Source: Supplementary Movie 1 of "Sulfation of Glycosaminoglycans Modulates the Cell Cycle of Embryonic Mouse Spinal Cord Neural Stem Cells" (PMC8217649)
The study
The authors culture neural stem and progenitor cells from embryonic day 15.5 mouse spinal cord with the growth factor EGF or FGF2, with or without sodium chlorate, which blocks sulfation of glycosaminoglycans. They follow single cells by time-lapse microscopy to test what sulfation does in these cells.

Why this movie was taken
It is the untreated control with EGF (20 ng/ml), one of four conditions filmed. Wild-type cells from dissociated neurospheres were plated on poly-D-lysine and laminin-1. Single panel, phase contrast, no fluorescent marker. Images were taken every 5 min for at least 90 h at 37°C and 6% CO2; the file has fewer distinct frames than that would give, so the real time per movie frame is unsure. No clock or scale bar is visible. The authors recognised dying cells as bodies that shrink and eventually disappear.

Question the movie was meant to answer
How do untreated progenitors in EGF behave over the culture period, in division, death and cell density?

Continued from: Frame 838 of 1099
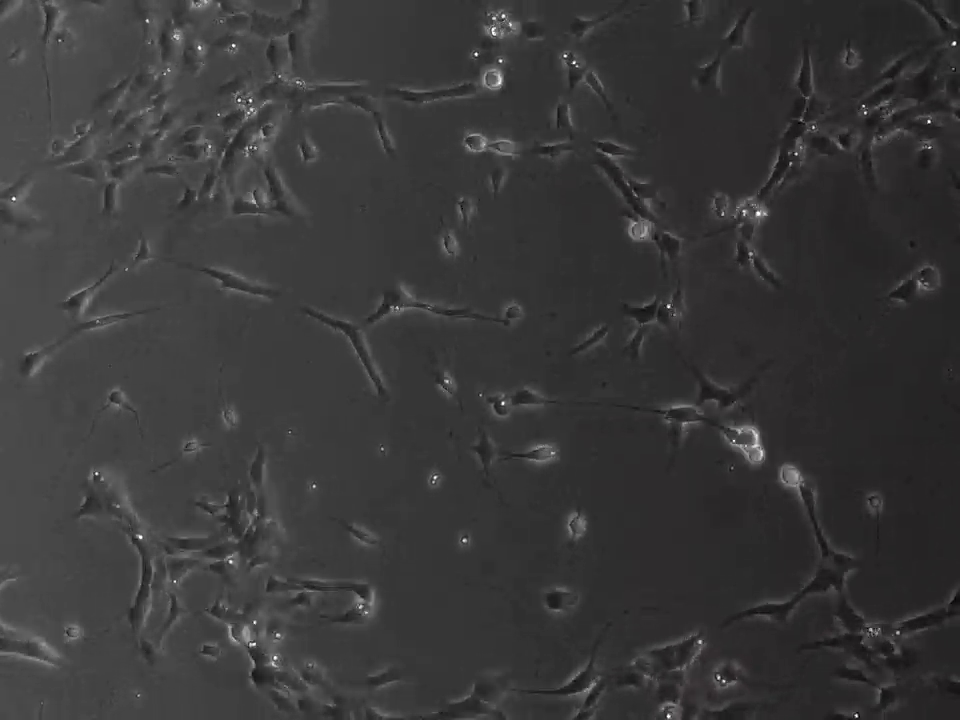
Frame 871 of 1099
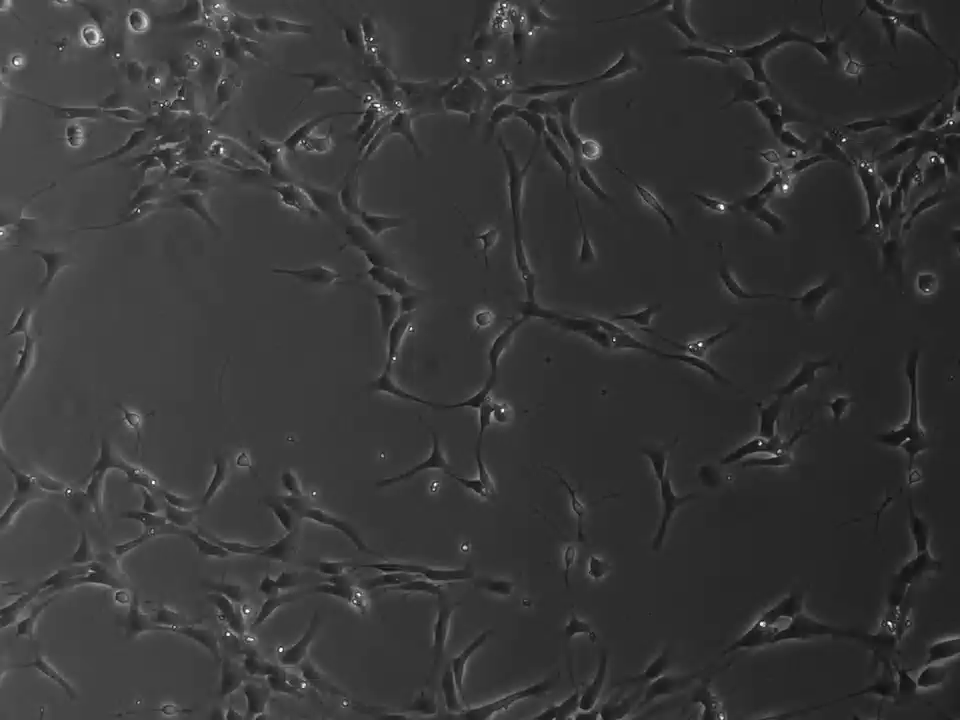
The progenitors are building a wider network while continuing to divide. The doublet on the right-hand chain passed through a lumpy, bright stage and spread cells soon occupied its place, supporting completed cytokinesis. Below the culture's centre, a long-stationary bright cell with fine branched processes withdrew them, rounded up, split and left two small daughters, which at once grew fine branched processes of their own. Neither immobility nor fine processes therefore excludes a dividing lineage, and the daughters rebuilt the mother's shape. Several rounded cells at upper left, one with a dark central band, are probably mitotic.

Cells streaming down from the upper clusters formed a new chain, and its tip met strands near the centre, joining previously separate groups. The lower-left groups spread into an open mesh, as expected when traction on laminin stretches reversible contacts.

Cells now occupy more areas at once and density has risen again, so births outpace losses, although immigration may contribute. The rounded cell near the right edge has barely shrunk and has not respread.

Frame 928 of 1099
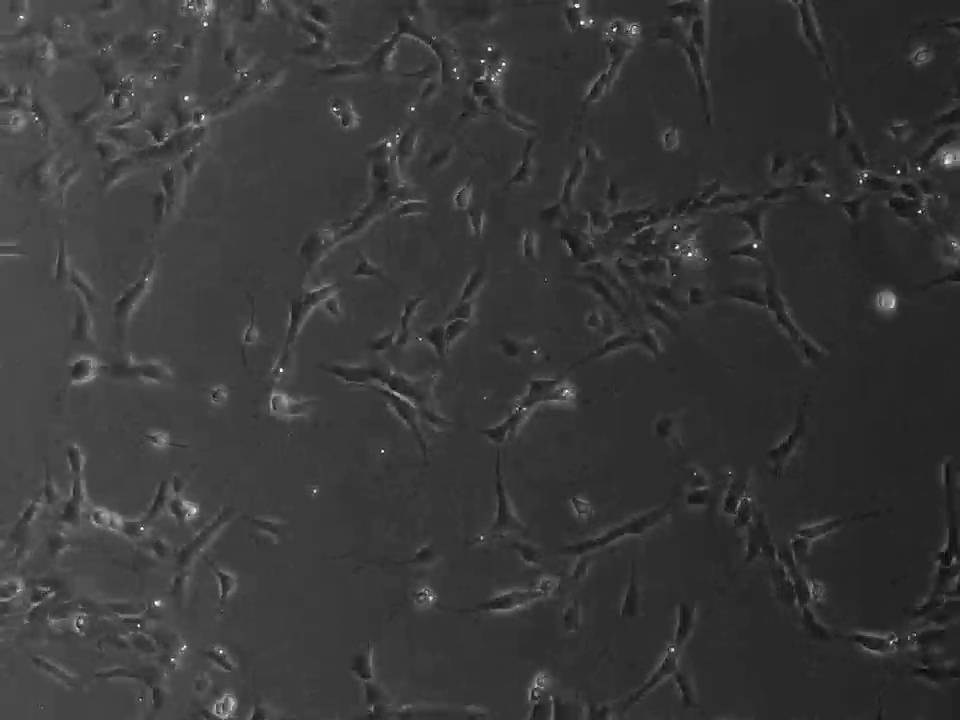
The progenitors have broken up the wide network while a burst of probable mitoses adds cells to the centre. The chain junction there first slid and re-formed, then opened into clusters and single spindle cells, so last note's wider network was another temporary arrangement, as expected when traction on laminin competes with reversible adhesion. Several bright rounded cells then appeared close together around the former junction, and slender or spread cells, some in parallel pairs, soon replaced them. Related cells with similar cycle timing could explain this, but lineages cannot be traced.

Upper-left cells streamed down in chains into the long-empty left side, while others gathered right of centre around beaded debris, which moved with the cluster. Because formerly bare areas fill while the upper clusters remain populated, births now more convincingly exceed losses, though immigration may add.

The small left-hand cell still survives with a fine process. The rounded right-edge cell never respread: passing spindle cells swept it along, it became smaller and granular, and it was lost among bright remnants at a chain tip, so it most probably died.

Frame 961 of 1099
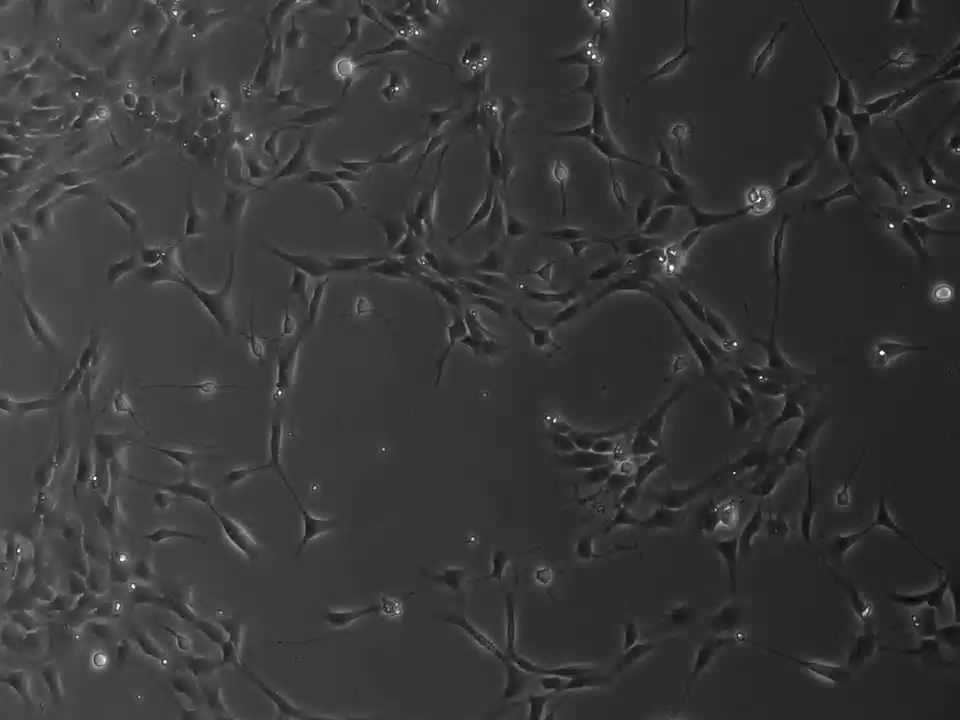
The progenitors are reconnecting into a wide network while division continues, and the rise in density is now clear: spread cells line chains across the upper half, and both left-hand clusters are packed, with about twice as many cells as at frame 415. Births probably exceed losses, though some immigration is possible.

Below the centre-left chain, two bright rounded cells appeared together and were quickly replaced by spread cells. Later, another rounded cell on the left passed through an irregular bright stage and gave way to a V-shaped, touching spread pair, as expected for daughters regripping laminin. On the upper-right chain, a spread cell has just rounded up within the chain and now shows two lobes, so it is probably in cytokinesis.

The central chains drew together, then stretched into arcs around bare laminin. Traction between reversibly adhering cells probably creates these arcs, so density and even coverage are separate matters. Beaded debris remains at one network junction without blocking passing cells.

A few small left-hand cells barely move, and one bears long, fine opposite processes; they are probably viable, perhaps differentiating, but their fate needs markers.

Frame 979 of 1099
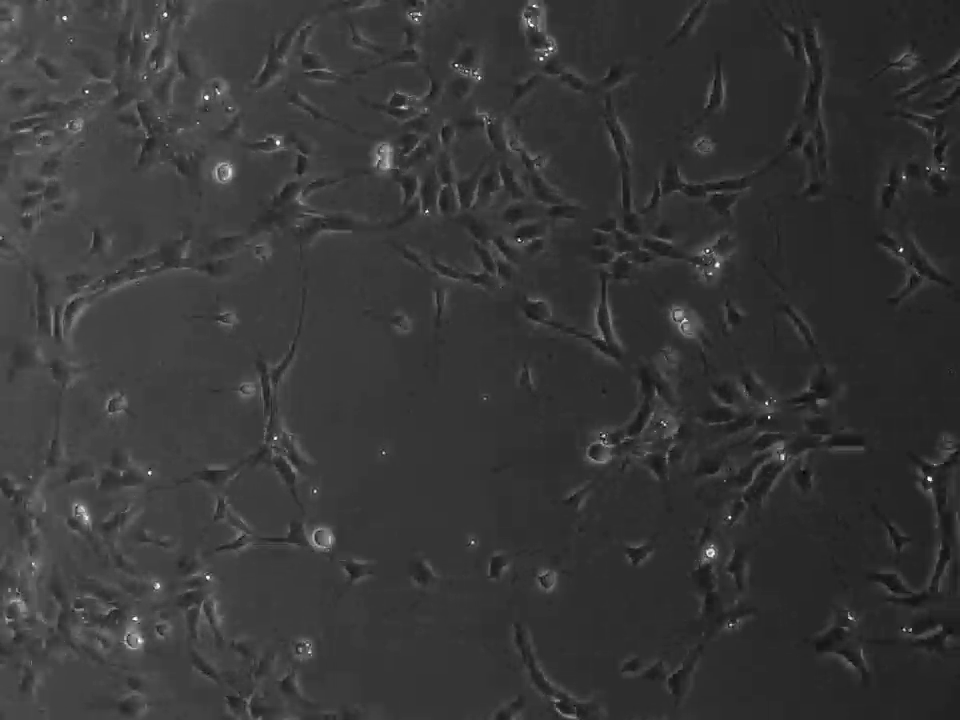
The progenitors are rewiring their network while continuing to divide, over too short an interval for a further rise in density to show. The sheath of cells joining the central junction to the lower-right cluster thinned and parted. In the gap, a cell shortened into a bright oval and then a two-lobed doublet, as expected at cytokinesis. The two-lobed cell on the upper-right chain was replaced almost at once by two elongated cells lying along the chain, with no shrunken remnant, which completes its mitosis. On the left, two bright rounded cells gave way to spread cells that extended into a long curved chain. A large smooth round cell now sits where a spread cell ended a lower-left chain, probably entering mitosis.

The two lower-right groups drew together and now radiate from a shared centre, probably through cell-cell adhesion under traction. Beaded debris persists at the central junction.

The small left-hand cell has shifted its body toward a nearby chain, and its long processes are less evident, so its fate remains open.

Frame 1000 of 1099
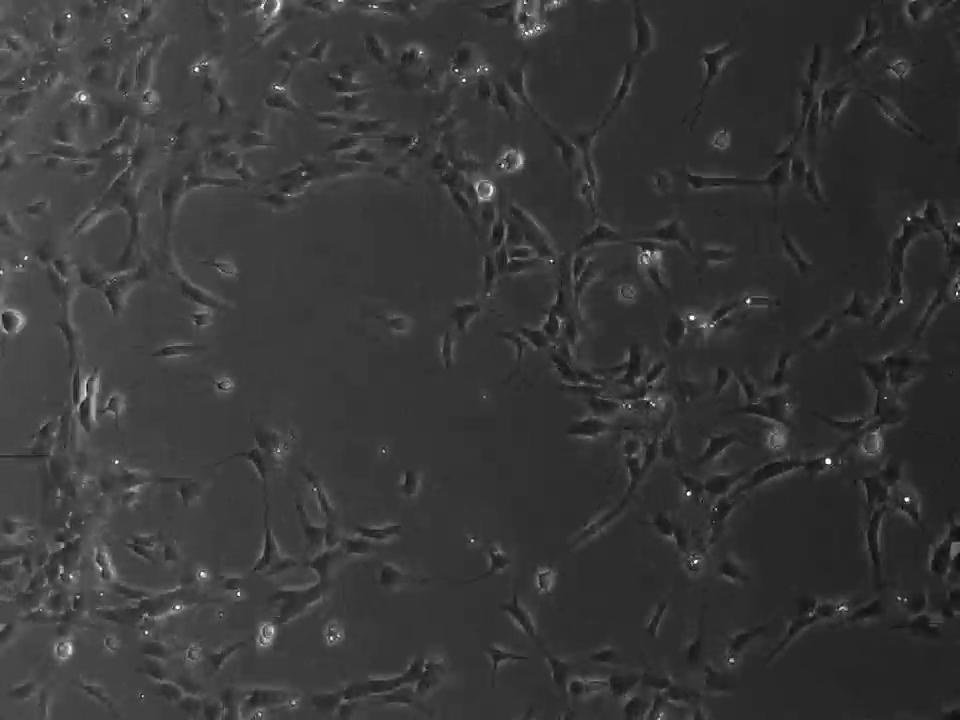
The progenitors are alternating between cohesion and spreading. In the lower-right group, the cells beside the debris packed into a compact, refractile cluster, opened into a ring, then flattened into spread cells and strands. This is probably cell-cell adhesion and actomyosin tension briefly beating laminin grip, then yielding. Because the cells respread, compaction and brightness here did not signal death. Their neighbours streamed toward the right edge and joined chains there, so the shared centre in my last note was temporary.

Division continues. The two-lobed doublet and the large round cell on the lower-left chain were both quickly replaced by spread cells, supporting mitosis. New rounded cells now sit on the right-hand chains and in the upper centre, probably mitotic.

The upper chains bowed around a wide bare area, where a few small cells still barely move. Beaded debris from the central junction was drawn out, probably dragged by migrating cells. Density has risen by about a tenth overall, although this bare area remains, so growth and coverage are still separate matters.

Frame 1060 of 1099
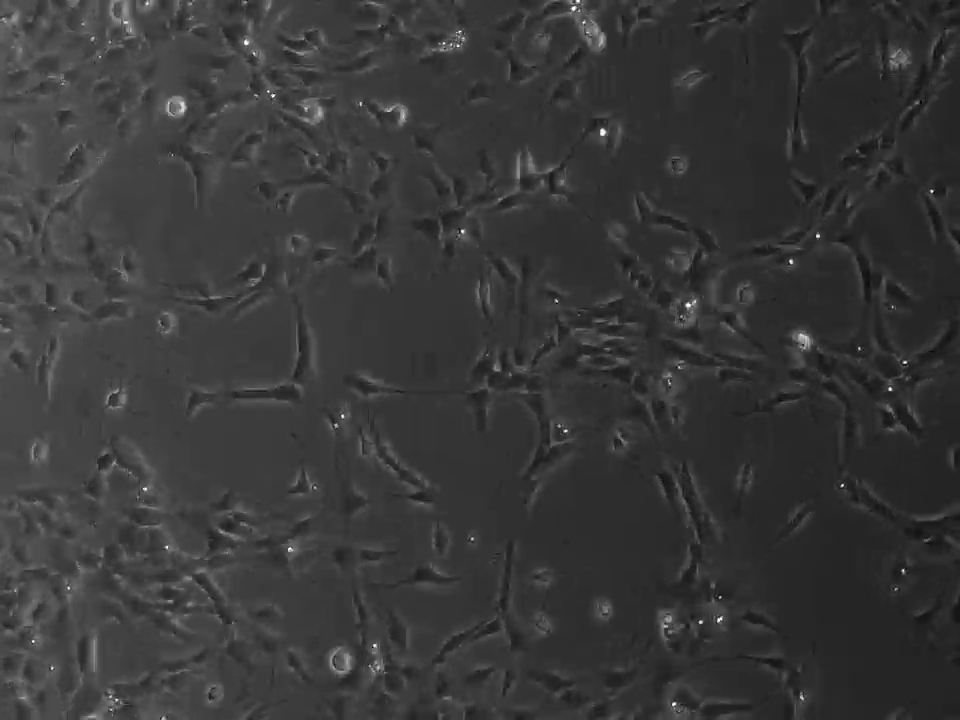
The progenitors are recolonising the bare laminin left of centre while division continues. A spindle cell first reached in from the left, others followed into a branching chain, and its front then bent into angled strands. Links with the lower cells formed and broke again within the interval, as expected when leading cells pull on followers through reversible contacts.

Right of centre, the debris-bearing cluster opened into a broad sheet of nearly parallel spindle cells, probably aligned by tension and side-by-side contact.

The rounded cells at upper centre and on the right-hand chains soon gave way to spread cells, supporting mitosis. Below the aligned sheet, another passed through round and lumpy bright stages before spread cells occupied the area. By contrast, a small, paler round cell in the upper right persisted throughout without dividing or clearly shrinking, so long-lasting rounding probably marks a quiescent or poorly attached cell.

Occupancy is more even and density has risen by a further tenth or so, so the bare areas fill through new cells as well as redistribution.

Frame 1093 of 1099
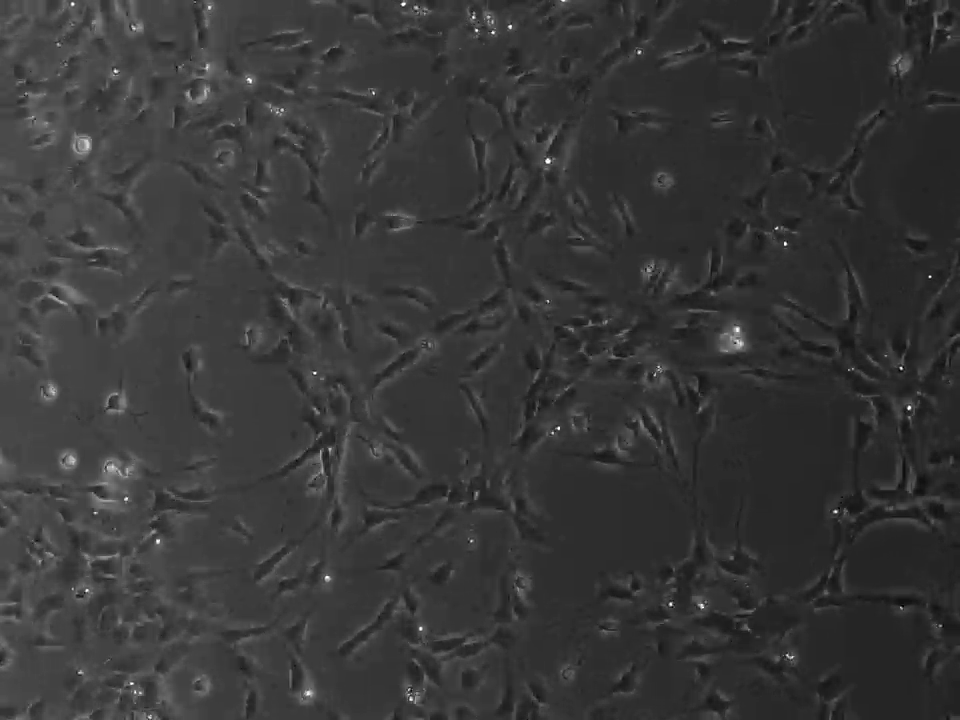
The progenitors are now filling the centre by both division and migration. In the bare laminin there, a large bright round cell appeared, became lumpy and elongated, and gave way to spread cells, the order expected for mitosis and re-adhesion. A round cell near the lower right edge likewise became two-lobed before spread cells occupied the area. Several rounded cells on the left are probably mitotic, though poor attachment remains possible.

Left of centre, the angled strands bent into an arc, then gathered into a dense hub from which spindle cells radiate, probably because cell-cell adhesion transmits traction between neighbours. Two cells inside the arc met end to end, now joined by a thin strand.

The small left-hand cell stayed put with fine branching processes, supporting viability and possibly differentiation, while the pale upper-right round cell still neither divides nor clearly shrinks. Central density has risen, but wide bare areas persist at lower right, so despite clear growth since plating the culture is not confluent.

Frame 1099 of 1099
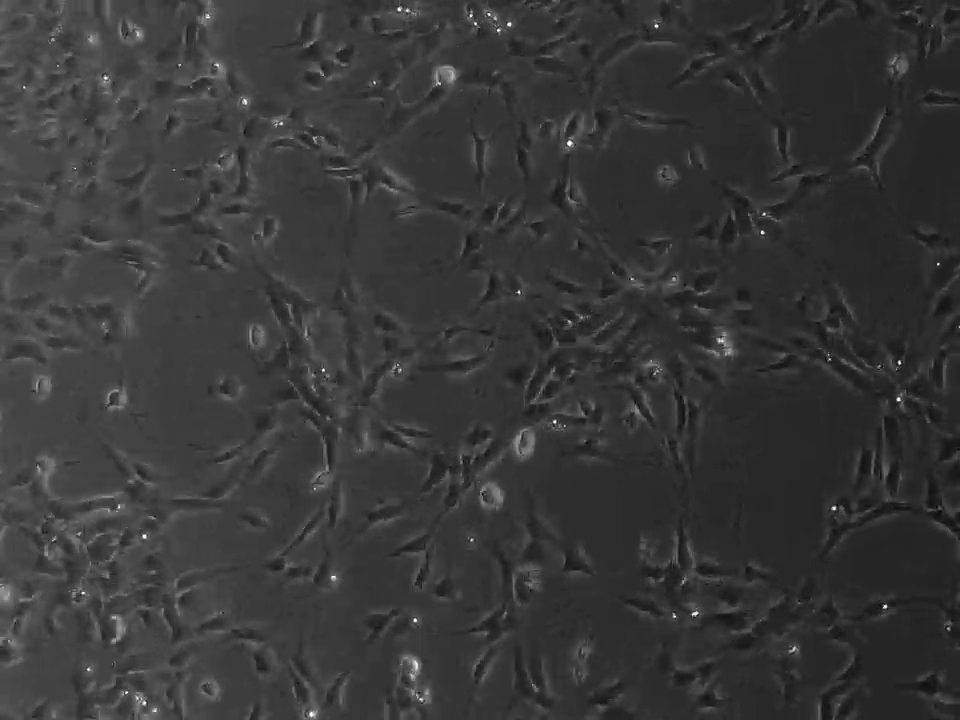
The progenitors are still cycling and rearranging as the movie ends. Just below the centre, two large bright rounded cells appeared one after the other. The first has a dark central bar, perhaps a metaphase plate, and both are probably in mitosis; the movie ends before their daughters could appear. On the left, a spread cell became a bright lumpy body and spread cells soon replaced it, supporting mitosis, but other rounded cells persisted there and beside the hub, so I called too many of them mitotic.

The two cells joined by a thin strand parted: the lower one merged with strands below, while the upper one stayed behind as a compact, isolated body, so that link was temporary. Right of centre, the aligned sheet fanned into radiating spindle cells.

The branched left-hand cell and the pale upper-right cell persist. Untreated EGF progenitors thus combine continued division, migration and some death, with net growth by the end but no confluence.

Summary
Spinal cord progenitors adhere to laminin, probably through integrins, while EGF receptor signalling likely supports survival, growth and cycling. Real timing is uncertain, so I give frames of 1099; if the file spans the 90 h recording, one frame is about 5 min. At frame 1 the population was mostly single, compact cells, some still round. By frames 139-277 many had become spindle-shaped, enlarged and migratory, while density stayed flat. Divisions began soon after frame 277: a cell rounded up, formed a doublet and became two spread daughters, with at least seven such sequences by frame 415. By frame 640 the cells formed chains that repeatedly joined and broke, as expected if reversible cell-cell adhesion competes with traction on laminin. Some bodies became beaded and shrank, so death ran alongside division. Density paused around frames 415-514, then climbed through most of the movie and fastest after about frame 980. At frame 1099 cells occupied most of the field as a mesh around bare laminin, with probable mitoses continuing and no confluence.

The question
Untreated progenitors in EGF divide repeatedly and outgrow their losses. Many divisions can be followed from mother to daughters (for example frames 347, 415, 459, 517, 701, 761 and 865), and rounding to separating daughters takes only about 6-10 frames. If a frame is about 5 min, this fits the roughly 30 min reported for a dividing cell in similar cultures (PMC6078350). Automated counts of dark cell bodies and the area cells occupy both rise about threefold from start to end, with much of the gain after frame 640. Death is rarer: one cell became a bright sphere by frame 213, the right-hand clump broke into beads and shrank by frames 514-640, a branched left-hand cell lost its processes and fragmented at frames 541-631, and a right-edge cell rounded at frame 811 and was lost as a remnant by about frame 913. In similar wild-type EGF cultures, about ten divisions were counted per death (PMC6078350). I did not count every event or build lineages, so I give no rates or cycle lengths, and migration across the borders is not excluded. This control alone cannot show what sulfation does; the chlorate movies are needed.

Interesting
First, small, nearly immobile cells with fine processes meet different fates. One divided near frame 761, and another withdrew its branches, divided near frame 865 and left daughters that branched again, while two others lost their processes and died or probably died (frames 541-631 and 801-913). Shape and low motility therefore do not mark a cell as differentiated or quiescent. Tracking followed by staining for βIII-tubulin, GFAP, nestin and Ki67 would identify them.

Second, beaded debris moved with living cells (frames 715, 723-739 and 1000). Progenitors may drag or engulf dead neighbours, which would also make counts of vanished bodies misleading. I am fairly confident of the co-movement and unsure of engulfment. pH-sensitive labelling of dead cells, with a phagocytosis inhibitor, would separate these.

Third, one migrating cell kept a thin process anchored at its old leading end while it rounded and split (frames 697-703), as radial glia do. A cell body later moved along that process (frames 715-735), so one daughter probably inherited it and its direction. My confidence is fair for the retained process and moderate for the inheritance, because the daughters entered a cluster. Sparse membrane and histone reporters would test it.

